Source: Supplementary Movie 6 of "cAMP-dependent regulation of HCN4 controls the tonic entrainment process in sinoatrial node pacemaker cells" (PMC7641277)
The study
The authors made knockin mice (HCN4FEA) whose pacemaker channel HCN4 cannot respond to cAMP, and compared their heart rhythm with that of wild-type mice, from the living animal down to single pacemaker cells of the sinoatrial node (SAN).

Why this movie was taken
It is one of a set of confocal calcium recordings made to see how individual cells behave inside the intact SAN network. This one is a whole-mount SAN preparation from an HCN4FEA mouse (12-week-old females were used), loaded with Fluo-4 AM (green, brighter when calcium rises), at 28 °C. Blebbistatin was present to suppress contraction. No TAT-TRIP8b peptide is mentioned for this movie. There is one panel: the image is a narrow strip along the top of the frame and the rest is black. The methods give 28 frames per second and 10 s recordings; whether the file plays at that rate is not stated. No clock or scale bar is visible in the frames supplied.

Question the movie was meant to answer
Where and when does calcium change in the cells of this tissue, and how do individual cells compare with their neighbours?

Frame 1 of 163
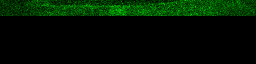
The tissue is the sinoatrial node, a mesh of small, electrically coupled pacemaker cells lying among fibroblasts and other cells. From other work, each pacemaker cell depolarises in diastole through HCN4, calcium channels and sodium-calcium exchange driven by ryanodine-receptor calcium release. Once threshold is reached, L-type calcium entry triggers release from the sarcoplasmic reticulum, and SERCA and the exchanger then clear the calcium. Fluo-4 therefore reports firing as a brief, cell-wide rise, while subthreshold release would appear as small local flickers. Normally cAMP shifts HCN4 opening to less negative voltages. In HCN4FEA cells it cannot, so less inward current should be available in diastole, and the recording can test whether every cell still fires with its neighbours or some fall silent. Blebbistatin blocks myosin, so calcium cycling continues largely without movement.

At this moment the cells show mostly low, uneven Fluo-4 signal, with no tissue-wide transient evident; the network is probably between beats. One patch near the middle is brighter, and a faint elongated streak beside it may be a cell lying along the strip. The patch could be a cell with raised calcium, or one that simply took up more dye; a single frame cannot separate these. The fine speckle is largely detector noise, so I would not read it as calcium sparks.

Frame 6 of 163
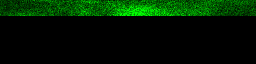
The central part of the node now probably fires: Fluo-4 stays low through frame 4, then jumps at frames 5 and 6, first along one edge of the strip near the middle and then brighter and wider. That abrupt rise over a broad area fits L-type calcium entry triggering sarcoplasmic reticulum release, rather than a small subthreshold flicker. Two weaker patches brighten along the same edge at the same time, one beside the main site and one close to one end of the strip (the near end), so other cells may be joining in. The far end changes little; it could hold silent, poorly loaded or out-of-focus cells.

The tissue also shifts. The streak and dark gap start sliding toward the opposite edge at frame 4, just before the rise, then disappear, so blebbistatin probably left some contraction. The patch that was bright at the start dims in that same frame, so a fall in calcium cannot be told from displacement. Movement may also have carried bright cells into view, so the spread cannot be read as conduction. One rise cannot show what HCN4 without cAMP control changes.

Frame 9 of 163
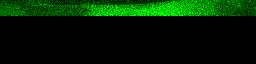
The central cells are still in the rising phase of their calcium transient, and more of the node joins in. Over three steps Fluo-4 brightens outward from the middle in both directions along the strip with little decline yet, so release still outpaces removal by SERCA and the exchanger. Spread this gradual could be coupled cells firing in turn, calcium travelling within a long cell, or a slow rise crossing the visible threshold at different times; the strip cannot separate these.

The near end also responds: its signal about doubles by frame 9 while the tissue between it and the central release stays dim, so it probably belongs to a separate release site or cell. The far end gives only a small, brief rise around frame 8. Neither end is therefore simply silent.

The dark gap returns along the far edge and widens as the tissue slides back. That shift should carry the first bright patch out of view, yet the signal grows, so the worry that movement alone made the rise is weakened, although focus could change. The gap stays dark beside active cells, so it is probably extracellular space or unloaded tissue.

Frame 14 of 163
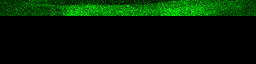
The calcium rise now behaves like a travelling wave of release inside a long cell. Its front toward the near end advances steadily, about 2% of the strip's length per frame, while the tissue beside the dark gap barely moves, so motion does not explain it. Behind that front, Fluo-4 in the middle fades, as expected if SERCA and the sodium-calcium exchanger are clearing calcium. On the other side the signal has reached a line where resting Fluo-4 also drops, and it weakens there, perhaps at a cell border.

An action potential should recruit the whole membrane of a cell almost at once, and cross coupled neighbours far faster unless this field is very large. I would therefore revise the earlier reading of L-type-triggered firing for this moving front: ryanodine receptors activating one another by calcium-induced calcium release now fit better. Slow cell-to-cell spread remains possible.

The near end, meanwhile, loses most of its own rise before the front gets there. That supports a separate transient at that end rather than an early part of this wave. Nothing here yet links either event to HCN4's lost cAMP response.

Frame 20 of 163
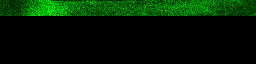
The calcium wave keeps travelling along the same cell or cell chain, which strengthens the case for regenerative ryanodine-receptor release. The Fluo-4 front heads for the near end at about 2–3% of the strip per frame, appears to quicken to 4–5% as the tissue shifts around frames 18–19, then slows in the last frame. Motion probably adds to that quick step, since front and tissue move together. Behind it the middle dims, so release is passing on as a band while SERCA and the exchanger clear its wake. The second bright patch fades roughly in place, so that arm of the release has ended. The slowing could mark a cell end or sarcoplasmic reticulum less ready to release.

The tissue shift almost closes the dark gap, yet the strip shows no simultaneous calcium rise. Neighbouring tissue may be contracting while this cell fails to fire. A cell not driven by action potentials could accumulate enough stored calcium to make such waves, but membrane potential is not recorded. Any role for HCN4's lost cAMP response remains untested here.

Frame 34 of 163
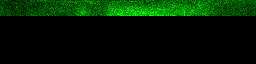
The first calcium wave dies out, and after a quiet spell the middle of the strip releases calcium again, this time after a visible local prelude. The fading Fluo-4 front reaches the near end around frame 25, so the slowing I noted probably did not mark a cell end, and SERCA and the exchanger then bring the signal low. From about frame 27 to 31 a confined patch in the middle brightens by roughly a quarter while tissue on both sides keeps fading and stays still. That looks like local sarcoplasmic reticulum release between beats. The patch dims at frame 32 as the tissue starts to shift, and an abrupt, broad rise follows at frames 33–34, with a smaller patch beside it.

This rise begins about 28 frames after the first, in roughly the same place, which suggests a recurring release site whose stores and ryanodine receptors need time to recover. The dark gap closes near frames 5, 19 and 33, but only the first and last closures accompany a central rise. Neighbouring tissue may therefore be beating about twice as often as this site releases calcium, though three shifts are few. An action-potential-triggered transient remains possible until the signal travels or fades.

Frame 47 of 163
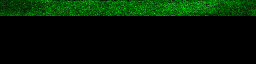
The same stretch of tissue now produces a second travelling calcium wave, but only one side of it travels slowly. From the middle to the border on the far side, Fluo-4 has already risen by frame 36, and the far end gives a brief, small rise at the same time. That near-synchronous part could follow an action potential. Toward the near end the front moves nearly 5% of the strip per frame at first, then about 2%, and stops by frame 42–43 roughly a fifth of the strip short of the end. The dark gap's border stays nearly still from frames 38 to 43, so motion cannot explain this spread. Slowing fits ryanodine-receptor release failing to recruit the next, perhaps less loaded, stores, or reaching a cell border. Signal then fades along the whole stretch as SERCA and the exchanger clear calcium.

The gap closes again at frame 47, about 14 frames after the last closure, with no new central release, although one edge of the near end begins to brighten. That supports two neighbour beats per wave. Because both waves began near a closure, beating neighbours might trigger release once stores recover, perhaps through depolarisation or stretch, but two waves cannot establish coupling.

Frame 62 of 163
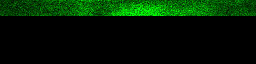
The middle of the node releases calcium a third time, again locked to what appears to be every second neighbour beat. SERCA and the sodium-calcium exchanger first clear the last wave, and central Fluo-4 stays low through frame 60; the local patch that preceded the second wave does not recur above noise. By frame 62 the same central stretch is abruptly bright, with the weaker patch again beside it, just as the dark gap closes.

The near end does something different: it brightens by about half from frame 47 to 52, starting at its outer corner, although the second wave had stopped well short of it. It therefore seems to release on the beat the centre skips, after staying quiet when the centre released.

Central releases now begin near frames 5, 33 and 61, about 28 frames apart, while closures come roughly every 14. Such regular timing weakens the idea of free-running waves from store overload. More probably, neighbour activity triggers each site, but only when its stores and ryanodine receptors have recovered. An action potential in every second beat could give the same ratio. Movement alone is unlikely, since the closures at 19 and 47 brought no central rise. Nothing here isolates HCN4's role.

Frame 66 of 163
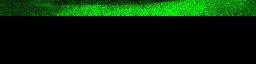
The third central release also becomes a travelling calcium wave, now with the widest recruitment so far. From frame 62 to 66 the Fluo-4 front toward the near end advances by about 20% of the strip, roughly 5% per frame. On the other side almost everything up to the usual border is bright by frame 63–64, and the far end beyond it rises too, by more than half at frames 64–66. So the far side responds within about three frames, while the near side is crossed step by step. A shared electrical trigger could fire the far side and start release that ryanodine receptors then relay along the near side.

The middle stays bright, so SERCA and the exchanger have not yet caught up with release. The dark gap reopens as before, but between frames 65 and 66 its border hardly moves while the near front keeps advancing, so motion is not the main cause. If these are recorded frames at 28 per second, that front has taken about 140 ms to cover a fifth of the strip, slow for an action potential exciting one whole cell. It seems faster than in the first wave, perhaps because stores are fuller, though tissue movement limits that comparison.

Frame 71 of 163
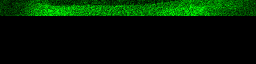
The third wave now passes its peak, and calcium falls first where release began. Between frames 66 and 71 the middle of the stretch dims while Fluo-4 stays brighter to either side, so SERCA and the sodium-calcium exchanger are probably overtaking release there as ryanodine receptors close. This recovery order fits a travelling band of release.

The front toward the near end still advances, by about 4–5% of the strip per frame until frame 68 and then only 1–2%. On the other side the brightest zone drifts toward the usual border and stays there as it fades. The far end beyond that border has almost returned to rest by frame 71, well ahead of the tissue just inside it. Its shorter transient, and the step in resting dye signal at the line, suggest a cell border between two regions. The dark gap stays open and its border hardly moves, so these changes occur between neighbour beats without help from motion.

The slowing weakens my frame 66 idea that fuller stores sped this wave: speed varies within each wave. Less loaded stores ahead could slow it, but store content is not measured.

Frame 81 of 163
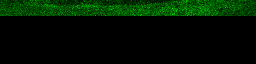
The third calcium wave reaches the near end of the strip while the cells behind it recover. Its Fluo-4 front advances roughly 2–3% of the strip per frame from frame 71 to 74, with the dark gap still open, so real spread brings it close to the end. Then, as the gap closes at frames 75–76, the near end more than doubles its signal within two frames and becomes brighter than the fading front that approached it. It stays raised after the gap reopens and has nearly recovered by frame 81. The near end also brightened on the last skipped beat, when no wave reached it, so it may add a release of its own here; movement may exaggerate the jump.

The second wave stopped earlier, so a fixed barrier on this side looks less likely than variable store or ryanodine-receptor readiness. The opposite arm decays in place and remains slightly brighter at 81, perhaps from slower clearance or more dye.

The closure comes about 14 frames after the last one, without a new central release. The central site again appears to skip a neighbour's beat, probably while still recovering. HCN4's contribution remains untested here.

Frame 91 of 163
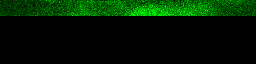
The central site releases calcium a fourth time, keeping its rhythm of one release for every two apparent neighbour beats. Fluo-4 stays low through frame 89, apart from a faint, confined brightening at the centre around frames 87–88 that may be a little local release before the beat. By frame 90 the middle and the weaker patch beside it rise together along one edge as the dark gap closes, and by 91 the middle is abruptly bright. That is about 29 frames after the third release and 14–15 after the last closure, which supports a site that responds only once its stores and ryanodine receptors have recovered.

The first rise already covers more than a quarter of the strip within two frames, faster than the later fronts, which moved 2–5% per frame. A near-synchronous trigger, perhaps an action potential, could therefore start release that then spreads slowly, so I leaned too far toward a single starting site at first. Signal is strongest along the edge from which tissue slides into view, so release may also begin outside the strip.

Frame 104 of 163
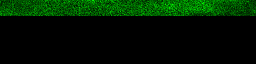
The fourth release becomes a travelling calcium wave, and it seems to start from at least two places. By frame 93 the weaker patch has brightened separately from the main one, and Fluo-4 fills the space between them by frame 95. Merging of two release sites could therefore account for some of the fast early spread in previous waves.

After that, the front toward the near end moves 2–3% of the strip per frame until it reaches it, with little sign of slowing. On the other side the rise is nearly synchronous as far as the usual border, and the brightest zone then drifts to that line and fades there by about frame 102, which favours a cell border. The far end beyond gives only a small, brief rise around frames 92–95. The dark gap's border hardly moves from frames 95 to 102, so motion is not driving the spread. The middle dims first, as SERCA and the sodium-calcium exchanger probably overtake release.

The gap closes again at frame 104, about 14 frames after the last closure, without a new central release. The two-to-one pattern holds while calcium is still clearing, consistent with incomplete recovery.

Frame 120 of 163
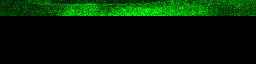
The central region releases calcium a fifth time, about 28 frames after the fourth, and this release again appears as two neighbouring patches with a dimmer zone between them. That strengthens the case for at least two release sites, or two cells, triggered almost together, probably by a shared electrical signal.

Beforehand, SERCA and the sodium-calcium exchanger clear the fourth wave; the near end, still bright at frame 105, is the last to recover. Central Fluo-4 then stays low to frame 117 with no clear ramp. The dark gap closes at frames 118–119, about 14 frames after the last closure. The weaker patch lights up first, at 118, the main site follows at 119, and both are bright at 120 while the gap is reopening. The release therefore starts during the tissue shift, as the earlier ones did, and follows its start by one to two frames. In ordinary excitation-contraction coupling calcium leads movement, so the moving tissue is probably driven by neighbours that fired earlier. They could trigger this site by depolarising or stretching it.

The rise keeps growing as the tissue slides back, so movement alone does not make it. The signal is strongest at the edge away from the gap, so release may extend beyond the strip.

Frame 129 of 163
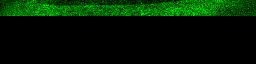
The fifth release becomes a travelling calcium wave, with its two starting patches joining by frame 121, as in the fourth. Ryanodine receptors then probably relay release outward. The Fluo-4 front toward the near end reaches it by about frame 129, moving 2–3% of the strip per frame without slowing, so stores along this path were apparently ready to release. On the other side tissue up to the usual border brightens within the first two to three frames, and its peak then drifts slowly outward, perhaps crossing a region of weaker release or cell coupling. The far end beyond gives another brief, small rise, back near rest by frame 127. The middle dims from about frame 125, as SERCA and the sodium-calcium exchanger overtake release there first.

The dark gap finishes reopening by about frame 122 and its border hardly moves from 123 to 129, so motion does not carry the slow front. The sliding back at the start could help the two patches appear to merge, but signal keeps rising in place afterwards. Near-synchronous firing across the far side and slow relay across the near side may therefore be two parts of one response.

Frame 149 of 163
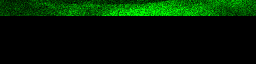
The central region releases calcium a sixth time, about 28 frames after the fifth, so it still responds to only every second apparent neighbour beat. The fifth wave first runs out at the near end of the strip, which is brightest around frames 131–132 and almost dark by 137, while its opposite arm fades in place as SERCA and the sodium-calcium exchanger clear calcium. The gap closes at frames 132–133 without a new central release, presumably because the site is still recovering. Fluo-4 then stays low, with no clear ramp.

At frame 146 the gap closes again while the middle brightens only faintly along the edge away from it. By 147, with the gap still closed, the main site is about halfway up; by 149 the gap has reopened, the middle is bright and the weaker patch is rising. Calcium thus lags the start of the shift by between one and two frames, much as in the fifth release, so this region probably releases just after its neighbours have begun contracting. That fits triggering by depolarisation or stretch; a late action potential remains possible. The far end brightens briefly at 148–150, as with earlier central releases. Whether this release travels is not yet visible.

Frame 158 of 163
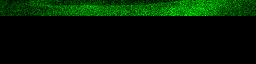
The sixth release becomes a travelling calcium wave, as all five before it did, but its slow front covers the least ground. The dimmer zone beside the weaker patch has little signal at frame 149, brightens by 151–152 and stays bright through 155, so it can release calcium but does so late. This fits spread from the main site, perhaps meeting release from the weaker patch. The front toward the near end then goes no farther: from about frame 152 it stands near the weaker patch, more than a quarter of the strip short of the end, and fades there by 158. On the other side the brightest zone drifts 2–3% of the strip per frame until about 157, stopping at the usual border, which again favours a cell border there.

By 155–156 the middle has dimmed between two brighter arms, so SERCA and the sodium-calcium exchanger are probably clearing calcium first where release began. The dark gap's border stays almost still from 151, so motion cannot explain either arm.

The near side is therefore the variable one, as if its stores or ryanodine receptors were less ready this time. Without wild-type tissue or voltage here, any dependence on HCN4's lost cAMP response remains unknown.

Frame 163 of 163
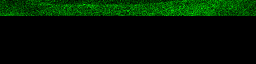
The sixth calcium wave is over, and the cells that carried it recover. Its front toward the near end had already stopped more than a quarter of the strip short, and only the arm beside the far border is still bright at frame 159. That arm fades in place through 163, including after the tissue slides back, so SERCA and the sodium-calcium exchanger are probably clearing calcium there. The second wave also stopped short, while the first, third, fourth and fifth reached the near end. This favours variable store or ryanodine-receptor readiness over a fixed border on that side.

The dark gap closes at frames 160–161, about 14 frames after the last closure, and reopens without a new central release, keeping the two-to-one pattern. The near end, however, begins to brighten from 160 and is clearly raised at its outer corner by 163, although no visible wave carried calcium to it. It did the same after the second wave, so it probably has its own release on the beats the centre skips.

Overall, this stretch gives slow waves beside what seem to be faster-beating neighbours, probably because it follows them rather than pacing them. Without voltage or wild-type tissue, HCN4's lost cAMP response cannot be named as the cause.

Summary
This stretch of HCN4FEA node repeatedly releases calcium in waves that start near its middle. Fluo-4 rises there near frames 5, 33, 61, 90, 119 and 147, every 28–29 frames (roughly 1 s if the file keeps 28 frames per second). Two nearby patches often rise almost together and merge. On the far side the rise reaches a probable cell border within about three frames, then its peak drifts outward. Toward the near end a front moves mostly 2–5% of the strip per frame. It reaches that end in the first, third, fourth and fifth waves and stops about 20% and 27% short in the second and sixth. The middle dims first, as expected if ryanodine receptors relay release while SERCA and sodium-calcium exchange clear calcium behind.

The tissue shifts every 14 frames, suggesting residual contraction nearby. Each release begins during every second shift, about one to two frames after it starts. Neighbour-triggered release with slow recovery is plausible; an independent rhythm near half the beat rate is also possible.

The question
The movie shows where and when calcium changes: six central releases (frames 5–25, 33–46, 61–82, 90–110, 118–137 and 147–160). Frame 20 catches the first wave near one end, 71 the third with its middle dimming, and 120 two starting patches.

It also allows a limited comparison between regions. The far end gives a brief, small rise with each central release, largest in the third (frames 63–68). The near end brightens separately at frames 5–13, and again on skipped beats at 47–53 and from 160, when no wave reached it. Between frames 27 and 31 a confined patch at the centre rises before the second wave; such a prelude is faint or absent before later ones. In the study's wild-type movie (Supplementary Movie 1) the whole field instead brightens together at every beat. Another HCN4FEA strip (Supplementary Movie 4) also shows near-synchronous transients, so this narrow view could have shown them.

Cell borders are not visible, so one cell cannot be separated from a chain. I called the neighbours "faster-beating", yet their firing is inferred from movement, never seen as calcium. One mutant preparation without voltage cannot show the mutation's effect.

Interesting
First, the centre releases once per two tissue shifts, while the near end can answer the skipped ones. Sites may respond to neighbours only after stores and ryanodine receptors recover, so regions fall out of step. I am fairly sure of the ratio, less of the near end's independence, unsure of coupling. Test with longer voltage and calcium imaging, changing the pacing rate or blocking gap junctions.

Second, the waves may mark a cell that is not firing action potentials. The study's authors report in a review that HCN4FEA cells, and less often wild-type cells, switch into a hyperpolarised non-firing mode, and that non-firing cells occur in the intact node [PMC8191466]. Slow spread on the near side is fairly certain; the membrane state is a guess, and the quick rise on the far side could instead follow an action potential. Test by patch clamp during imaging in wild-type and HCN4FEA tissue, and by blocking ryanodine or L-type channels.

Third, starting patches recur in similar places, the far side always stops at the same line, and the near-side front stops at different distances. A fixed border on one side and variable release readiness on the other could explain this. I am moderately sure of the pattern, less of the cause. Test by staining membranes, ryanodine receptors and connexins in the same cells after imaging.

